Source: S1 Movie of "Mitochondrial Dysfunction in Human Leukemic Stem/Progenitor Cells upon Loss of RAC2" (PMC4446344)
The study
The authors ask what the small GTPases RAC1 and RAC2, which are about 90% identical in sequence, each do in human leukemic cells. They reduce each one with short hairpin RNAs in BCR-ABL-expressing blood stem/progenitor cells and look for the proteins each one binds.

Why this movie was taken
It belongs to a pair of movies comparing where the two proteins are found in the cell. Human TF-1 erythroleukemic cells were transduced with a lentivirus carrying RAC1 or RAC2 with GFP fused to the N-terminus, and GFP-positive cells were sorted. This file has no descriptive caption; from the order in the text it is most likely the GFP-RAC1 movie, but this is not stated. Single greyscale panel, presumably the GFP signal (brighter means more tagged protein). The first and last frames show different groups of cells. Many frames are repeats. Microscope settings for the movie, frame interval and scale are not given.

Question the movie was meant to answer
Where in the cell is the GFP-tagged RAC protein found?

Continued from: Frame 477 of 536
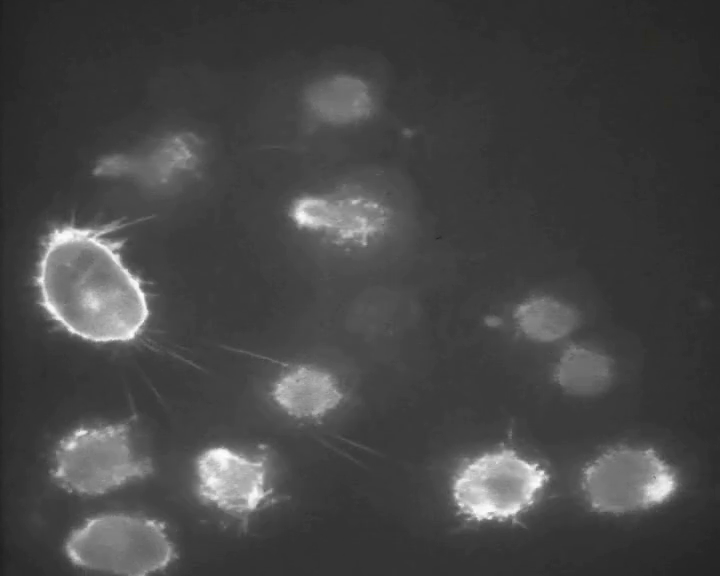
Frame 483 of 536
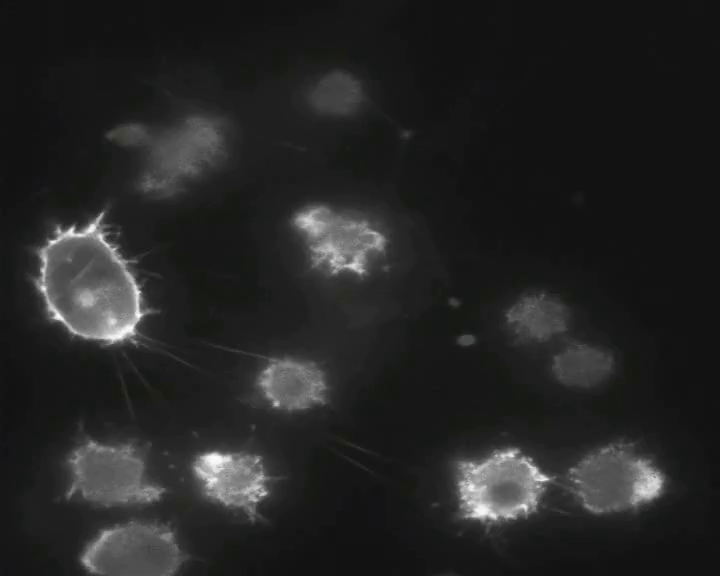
The cell stays compact but redistributes its spikes: the long ones leaning over the front flank are gone, a short peaked tuft remains at the front, and new short spikes line that flank. Actin bundles probably turn over all around the edge, so the front is weakly defined without anchors. Everything changes in one step between frames 481 and 482, so growth and retraction rates cannot be read. GFP-RAC follows every spike and the rim, and the perinuclear patch persists with a small bright spot nearer the rear. The background drops, so sharper contrast does not mean RAC recruitment.

The rear fibres now fan out from the cell corner, supporting lasting continuity; a fibre passing the small round cell can also be traced almost back to it.

The smooth cap of the upper cell becomes ruffled lobes, and a rounded neighbour keeps its cap but loses its opposite spiky mass, whereas the farthest cell keeps its cap. That cell and its neighbour now meet through fine spikes, though adhesion is unproven.

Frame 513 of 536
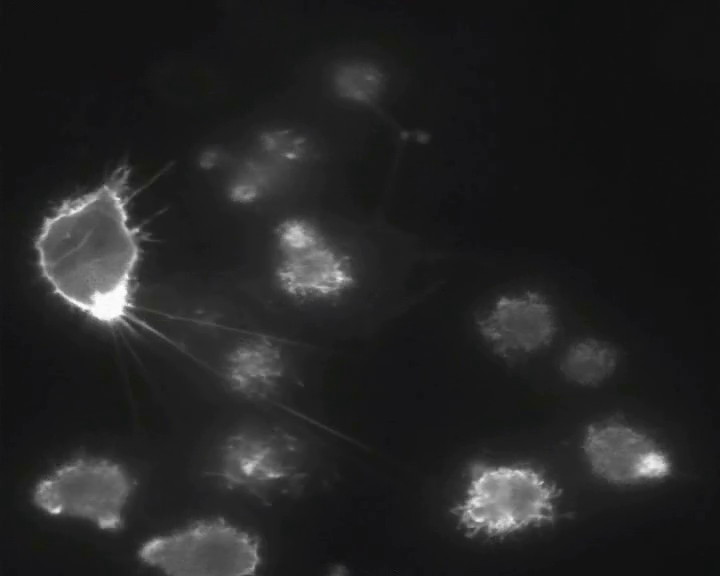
The cell regains a front and rear: its rear corner builds a dense GFP-RAC cap where the fibres converge, while its blunt front draws into a spiky point. The cap begins as bright folds by frame 488, fills out by 498 and then persists; meanwhile the body shifts modestly toward its front, away from the fibres. It resembles the neighbours' caps and is probably a uropod-like store of folded membrane, perhaps fed by the fibres. RAC recruitment is also possible, but a tag for total protein cannot show activation.

By 498 the main fibre runs unbroken past the small round cell and stays nearly straight, so strands seen apart earlier probably belong to one tethered, tensioned fibre. The perinuclear patch becomes diffuse by 498 and indistinct by 513, through dispersal, merging with the cap or focus.

The farthest cell's broad cap tightens into a knob, and its spiky contact with its neighbour is gone by 488, so that contact was temporary.

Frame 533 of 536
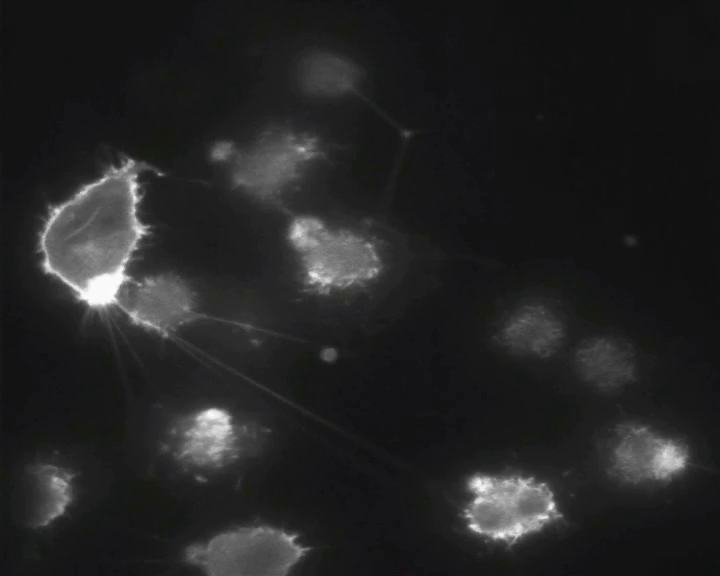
The cell keeps the polarity it has just regained: the dense GFP-RAC cap stays where the rear fibres converge, while the front draws into a hooked, spiky process. The long flank spikes are gone by frame 520 and short ones replace them, consistent with continued actin turnover. By 533 a faint strand leads from the hook toward the upper neighbour, though contact is unproven. The perinuclear patch is distinct again by 526, so it had not merged into the cap.

A spiky cell appears between the fibres by 520, tapers along them at 526, and lies rounded against the cap by 533. It may be gripping the fibres, but a faint body remains at the small round cell's old site through 523, so it may be a different cell entering focus.

The spiky cell below gains a bright cap by 526, again showing that caps form repeatedly. Total GFP-RAC therefore lines the whole plasma membrane, with a cytoplasmic pool, and looks brightest at folded poles; where it is active remains unknown.

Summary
RAC proteins cycle between GTP and GDP states. At membranes, active RAC promotes branched actin assembly; RhoGDI holds a soluble reserve. Here one TF-1 cell grips, pulls, lets go and repolarises. Its long rear process collapses between frames 69 and 70, and its side anchor goes between 86 and 89, leaving membrane-clad retraction fibres. The cell then becomes a bipolar band (frame 151) and a wedge (209-345), protruding at both ends. The lower arm shortens, regrows and finally fails by 371, the narrow end by 427, and the cell rounds into an oval by 451-465. By 498 it has rebuilt a dense rear cap where its fibres converge, and by 533 it has a hooked, spiky front. The file holds only 86 different images, about one every six frames, and each release fits within one such step, after slower thinning. That suggests stored tension, probably from myosin II; spikes and ruffles suggest continuing actin assembly. Neither was labelled. GFP-RAC lines the outline throughout. Fibres that stay in place support following one cell in one field while neighbours come and go. With no known time between images, speeds cannot be given.

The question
GFP-RAC is concentrated at the plasma membrane, including spikes, folds and retraction fibres, with a clear cytoplasmic pool, an only slightly dimmer nucleus and a patch beside the nucleus. Along the main cell's edge the rim is typically 1.3-1.9 times as bright as the interior just inside it. Frames 1, 151 and 345 show this best; 465 and 533 show it in a compact cell and several neighbours. In the paired file (S2) the label instead fills the cytoplasm, with bright spots: the edge is only 0.8-0.9 times the interior, and in the cell measured the nucleus is about a quarter as bright as the cytoplasm, against about nine tenths here. The two proteins therefore differ clearly in location, with this file fitting the more basic, membrane-seeking tail of RAC1, though neither file's identity is stated. The movie answers the question clearly for overall location, but only partly for its meaning. Bright caps and tips may be stacked membrane, the tag cannot report GTP loading, and overexpression may alter the cytoplasmic share.

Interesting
1. Beads move along retraction fibres toward the cell, mainly in frames 115-271, while beads on a crosswise strand stay put. The cell may be recovering membrane through tension or retrograde actin flow. Fixed beads, and beads where fibres meet, could instead be early migrasomes, which in other cells start at fibre junctions under membrane tension (PMC11900186). Movement is well supported; mechanism is a guess. Test: image a membrane dye with LifeAct and tetraspanin 4, sever fibres by laser, and inhibit myosin II.

2. Caps form and vanish repeatedly in several different rounded cells (about 333-533), and the main cell builds one at its fibre roots (488-533). They may be uropod-like poles, with folded membrane or recruited RAC. Recurrence is fairly certain, though rotation and focus contribute; identity is uncertain. Test: take z-stacks, measure GFP-RAC against a neutral membrane marker, stain ezrin and CD44, and use a RAC activity sensor.

3. A patch beside the nucleus persists, tightening and loosening. It could be Golgi or recycling endosomes holding RAC for delivery. Its presence is likely; its identity is open. Test: co-label GM130, Rab11 and centrosomes, then photobleach it.

